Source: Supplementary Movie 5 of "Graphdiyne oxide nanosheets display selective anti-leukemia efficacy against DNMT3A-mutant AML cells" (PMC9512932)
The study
The authors add graphdiyne oxide (GDYO), a flat carbon nanomaterial, to human AML cell lines with or without mutations in the DNA methyltransferase gene DNMT3A, and test what it does to the cells, including their actin cytoskeleton.

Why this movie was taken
It belongs to a set of six comparing saline (PBS), GDYO and graphene oxide (GO) in two cell lines. This one is HL-60, which has normal DNMT3A, treated with GDYO. The cells express Lifeact-tdTomato, a fluorescent label for filamentous actin, and sit on fibronectin-coated glass. GDYO was added at time zero; the methods give TIRF imaging over 48 h, one image every 10 min. The file has fewer frames than that (39, about 16 distinct), so the real time per frame is unsure. Single panel. The colours look like an intensity scale (blue probably low, orange high), but no key is given. No clock or scale bar is visible in the frames checked.

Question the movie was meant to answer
Does the filamentous actin signal in HL-60 cells change over time with GDYO, and if so, where in the cell?

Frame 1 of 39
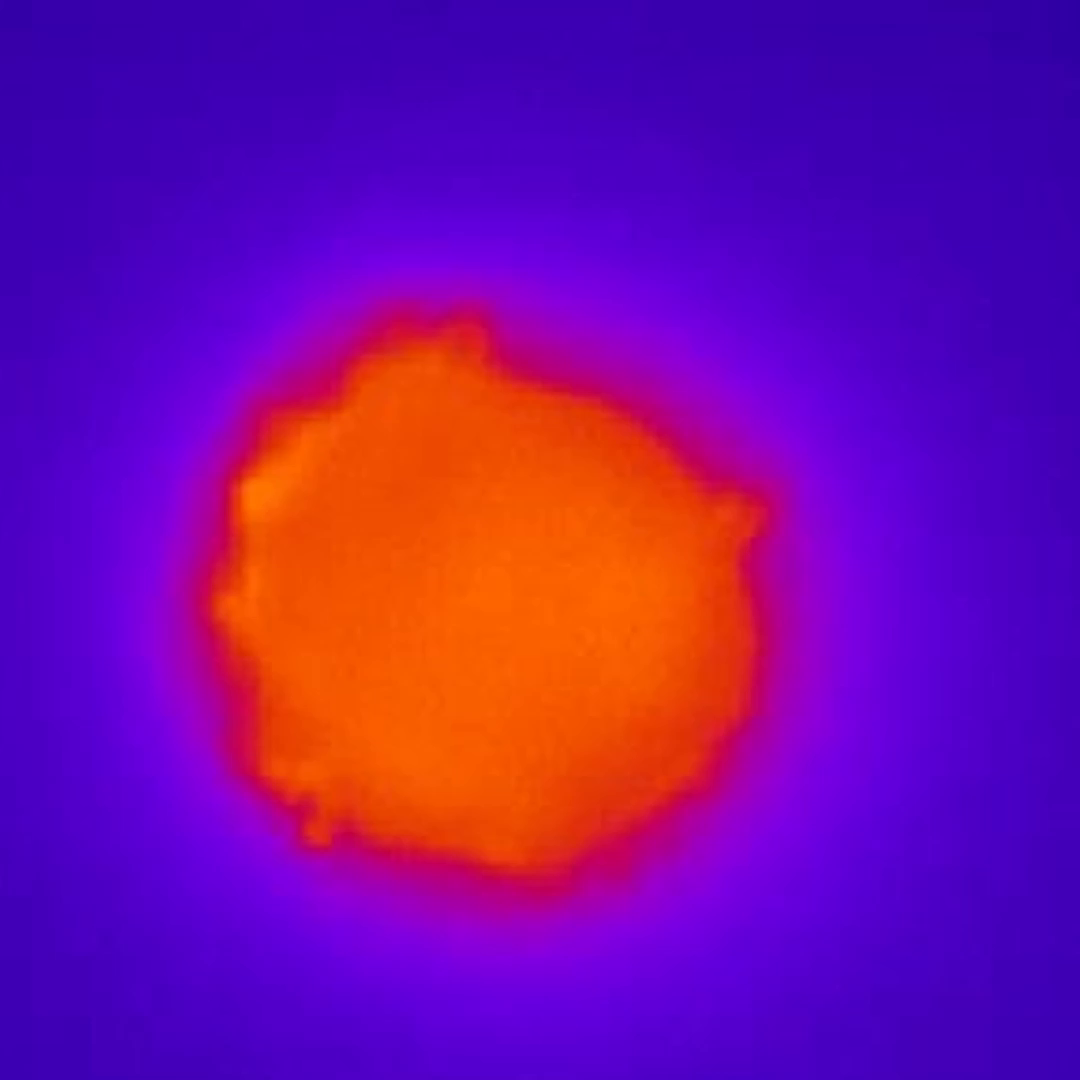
A single HL-60 cell, a human promyelocytic leukaemia line with normal DNMT3A, rests on fibronectin with its actin network apparently intact. Leukocytes of this kind are kept round by a thin actin cortex under the membrane, which is continually rebuilt: Arp2/3 and formins assemble filaments, cofilin dismantles them and myosin II tenses them. Integrins can link the cortex to fibronectin, usually through small, short-lived contacts rather than stress fibres. Lifeact-tdTomato reports filamentous actin, but it also binds monomers, so part of its signal is a diffuse cytoplasmic pool.

The experiment asks whether GDYO shifts this balance of assembly and disassembly. The sheets could act from outside by engaging adhesion receptors, or from inside after uptake; this movie alone cannot separate the two.

At the start, the cell is compact and roundish, with no lamellipodium or polarity. Lifeact signal is high and nearly even across its body, with no resolvable cables, and slightly stronger along one stretch of the margin. Several short, blunt projections there are probably small actin-rich ruffles or microvillus clusters, though small blebs are possible. The surrounding glow suggests out-of-focus light, so the broad signal cannot be assigned to the basal cortex alone.

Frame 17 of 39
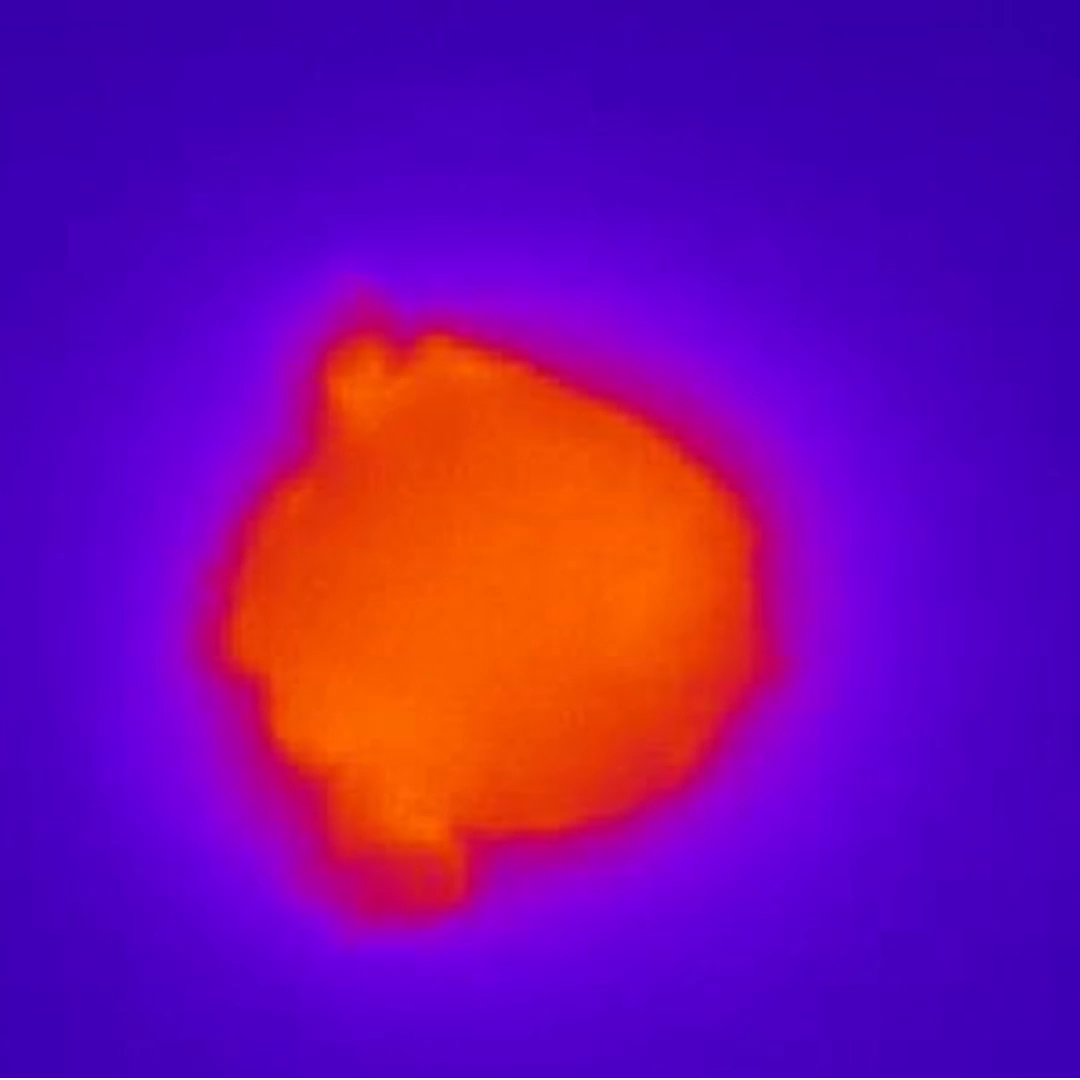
The HL-60 cell is remodelling its edge while keeping its overall filamentous actin signal: Lifeact across the body is about as strong as at the start, with no general loss. The cortex has been rebuilt locally. The projections and the stronger marginal stretch seen earlier are gone, two knobs now stand close together on one side, and a broad lobe has pushed out on another.

That lobe has a strong Lifeact base but a weaker outer part. Probably it is either a bleb, where pressure from myosin contraction drives membrane off the cortex before actin refills it, or a thin ruffle pushed out by Arp2/3-driven assembly. The weaker tip could mean fewer filaments, less thickness or distance from the glass. Blebs typically retract within one to two minutes (PMC4632591), so images minutes apart cannot settle this. Such activity shows live turnover, but it does not need GDYO: by the same frame the HL-60 cell given only PBS has also lost its early projections and reshaped its margin at a nearly unchanged Lifeact level.

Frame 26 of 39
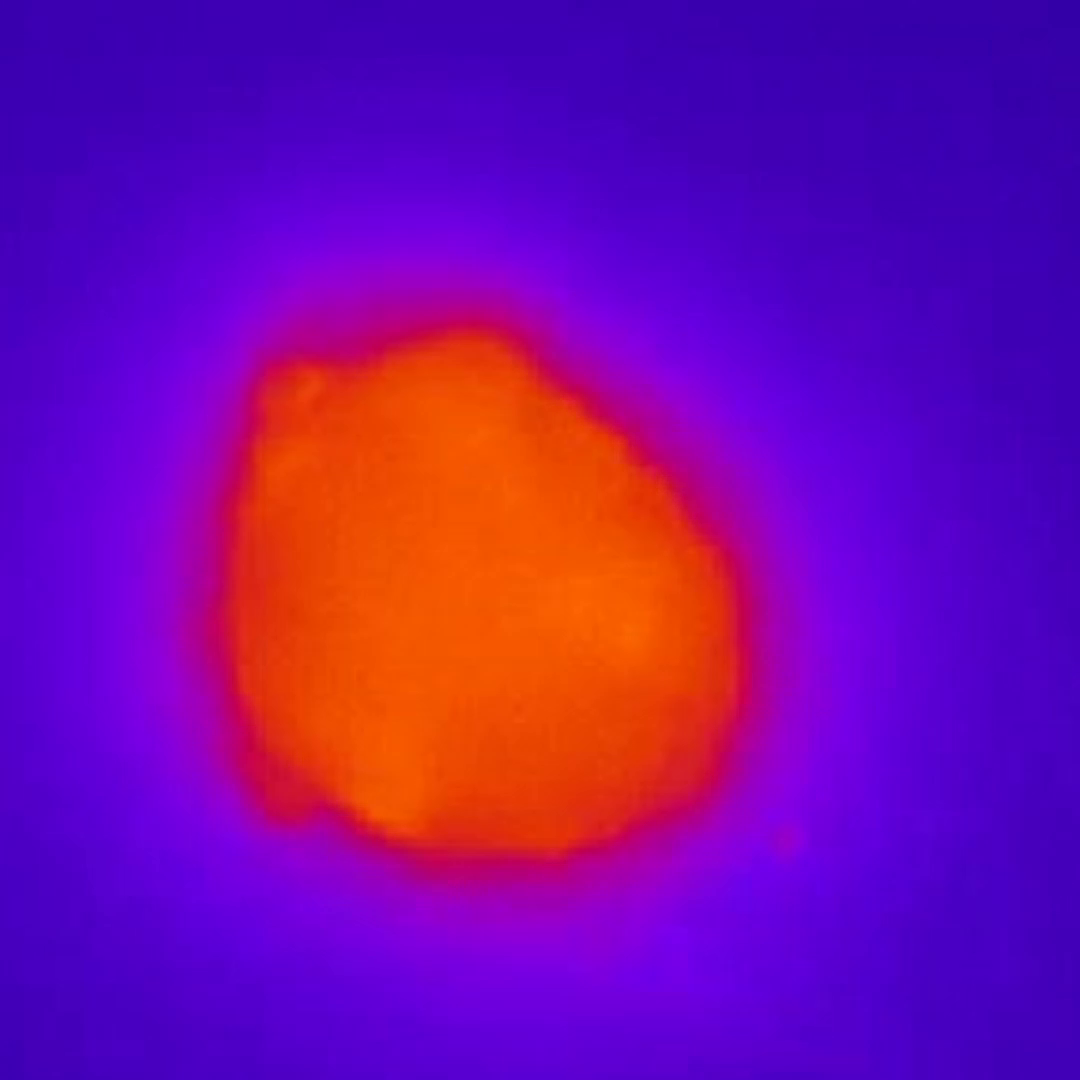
The HL-60 cell has taken back its large lobe and restored a smoother, compact outline, so that protrusion was temporary and did not become a stable leading edge. Lifeact stays slightly stronger just inside the margin where the lobe's base was. Actin and myosin rebuilding a cortex under a bleb and pulling it in would fit this, but so would a ruffle folding back, and the interval is too long to choose between them. A smaller bump with weak Lifeact now sits beside the old site.

Elsewhere the two knobs have given way to a broad shoulder that fills the former hollow next to them, while the margin across the cell has drawn inward. The cell is thus shifting its outline without clear spreading or polarity.

Lifeact across the body remains high, with at most a slight, uncertain drop. So far filamentous actin appears to be moved around locally with no obvious overall loss, although the diffuse reporter pool could mask a modest one.

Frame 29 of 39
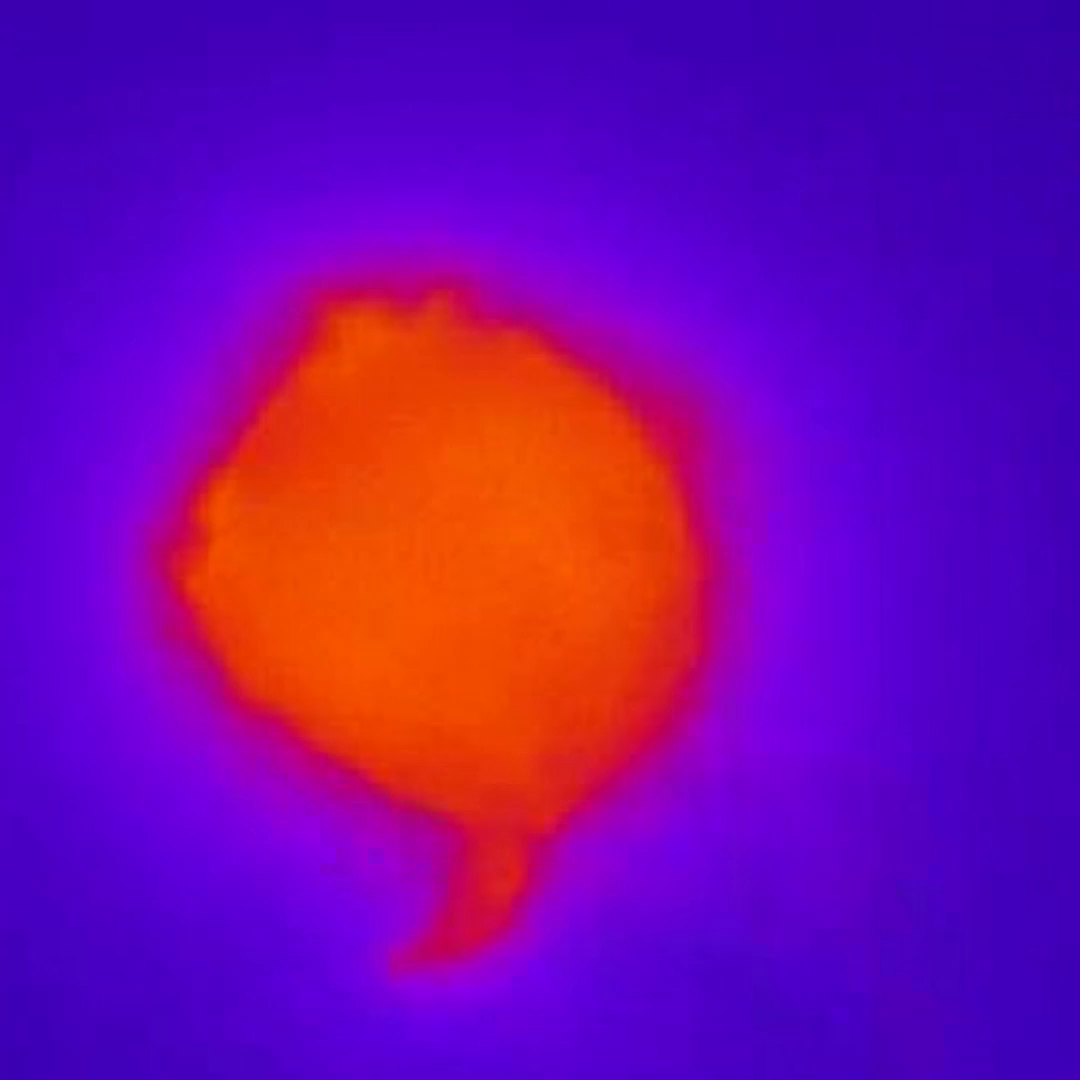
The HL-60 cell has broken its rounded symmetry by sending out a curved, tapering process about a quarter to a third of a body diameter long. Before this the cortex had drawn the cell into a smooth oval, with only a small peak and then a Lifeact-rich knob at the far margin. The process then appeared within a single recorded step.

Its shape suits an actin-supported pseudopod or a uropod-like tail better than a round bleb. Small ruffle-like projections opposite it and a slight shift of the body that way hint at polarity. However, its tip lies beyond the cell's earlier footprint, so a simple retraction tail left stuck to fibronectin is less likely, unless the cell moved out and back unseen.

Lifeact is weaker in the process, perhaps because it is thin, but remains high across the body. The cell still remodels actin vigorously, with no clear overall loss.

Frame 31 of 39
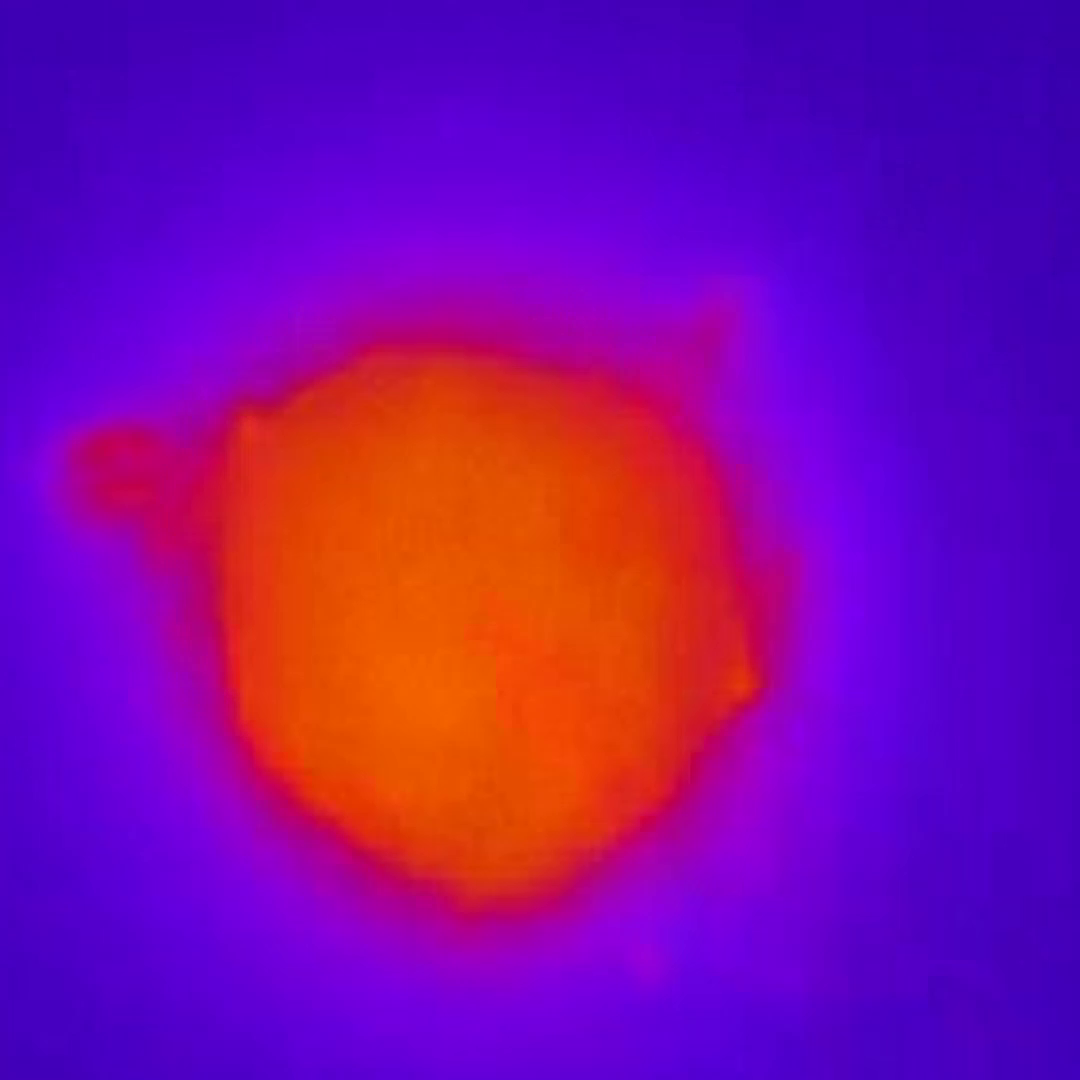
The HL-60 cell has abandoned the polarity hinted at earlier: it pulled in the tapering process within one recorded step, then pushed out new protrusions at other sites. A stable uropod is now unlikely. The process first gave way to a smooth oval with a small Lifeact-rich patch near its former base, perhaps where its actin was folded back into the cortex.

The new, knob-ended process lies far around the margin from the old one. Its head has a stronger Lifeact rim around a weaker centre, which would fit a bleb rebuilding its cortex, although a curled ruffle could look similar. A fainter, pointed extension and a small Lifeact-rich tip have formed on the opposite side. Protrusions in several directions suggest that no single front is suppressing its rivals.

Lifeact remains high in the body but now falls off more toward the margin on the side of the pointed extension, perhaps because the cell is thinner or less close to the glass there. Actin is still being redistributed, with no clear overall loss.

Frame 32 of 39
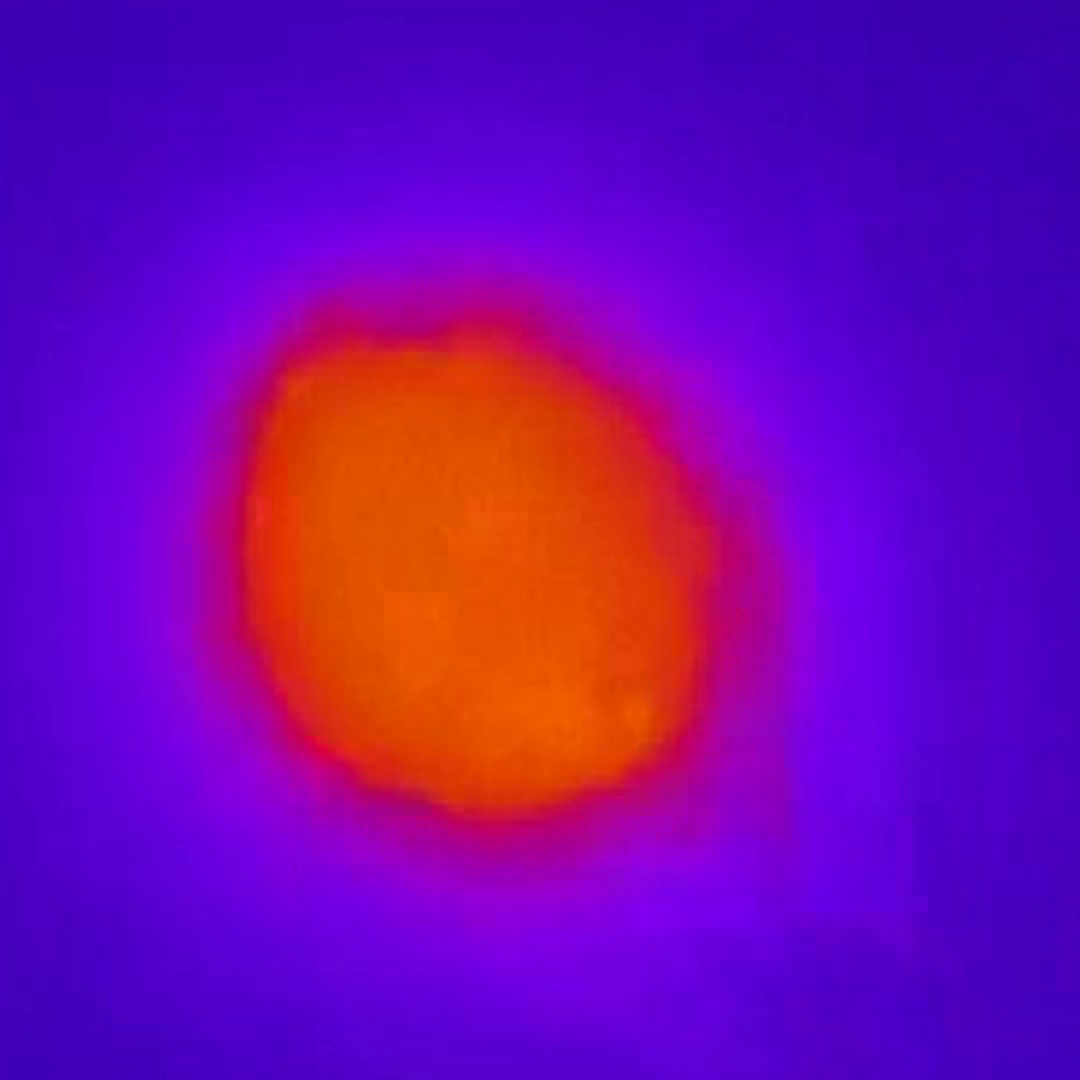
The HL-60 cell has pulled in all its protrusions within one recorded step and contracted into a smaller, rounded body. The knob-ended process, the pointed extension and the small Lifeact-rich tip are gone, and the bright footprint is about a fifth to a quarter smaller, having retreated most on the side away from the pointed extension. Probably myosin II tension in the cortex outweighed new assembly at the edge, perhaps as weak fibronectin contacts let go. The softer margin would fit a cell rounding up off the glass, but a focus shift could exaggerate both blur and shrinkage.

Two shallow bumps with a dent between them now mark one margin, and a weak Lifeact fringe flanks another, perhaps thin or raised membrane. A small, slightly stronger spot lies just inside the margin near the lost tip, possibly its actin folded back in.

Lifeact per area stays high, so the smaller footprint need not mean filament loss: actin may have moved out of the imaged plane.

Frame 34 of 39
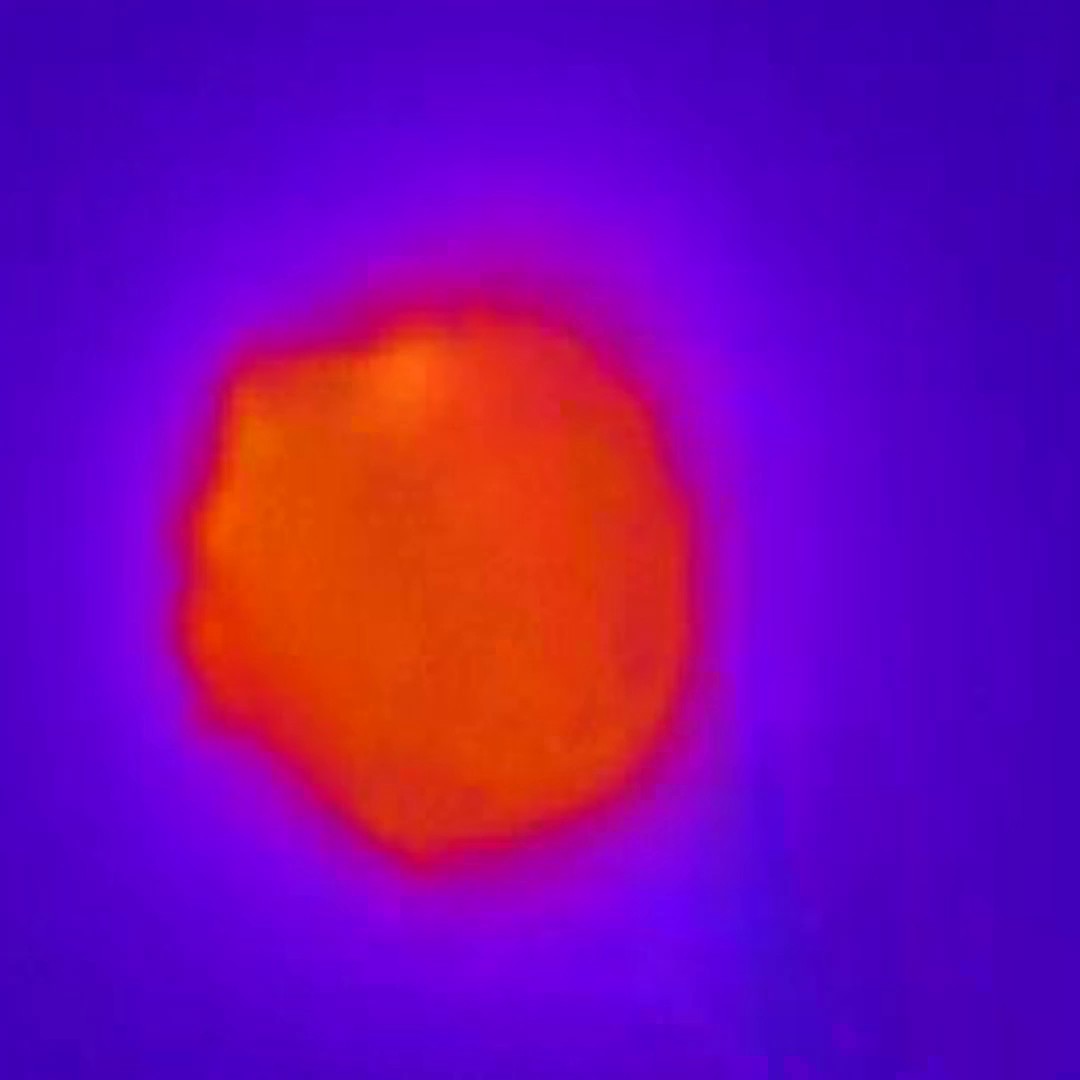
The HL-60 cell first finished rounding up, then spread again, so the contraction was at least partly reversible and the cell can still build and anchor new edge. Cortical tension smoothed the two bumps and their dent into a nearly circular outline. Within the next recorded step the footprint grew by roughly a tenth, recovering about half of what the contraction had cost, and gained blunt corners joined by straight or slightly hollow edges. Probably Arp2/3-driven assembly pushed the margin out while integrins gripped fibronectin at the corners and myosin tension straightened the edges between them. The crisper margin fits closer contact with the glass; refocusing could add to it but would not create corners.

Lifeact is now uneven: a strong patch and smaller ones line the margin on the side that advanced most, while the opposite side, which drew in slightly, is weaker. This could be a new front with fresh filaments, or folded, thicker edge. Away from the patches Lifeact is slightly lower, continuing a slow decline across recent frames. Redistribution into the patches could contribute, but the PBS-treated HL-60 cell has dimmed at least as much by the same frame, so the decline does not point to GDYO.

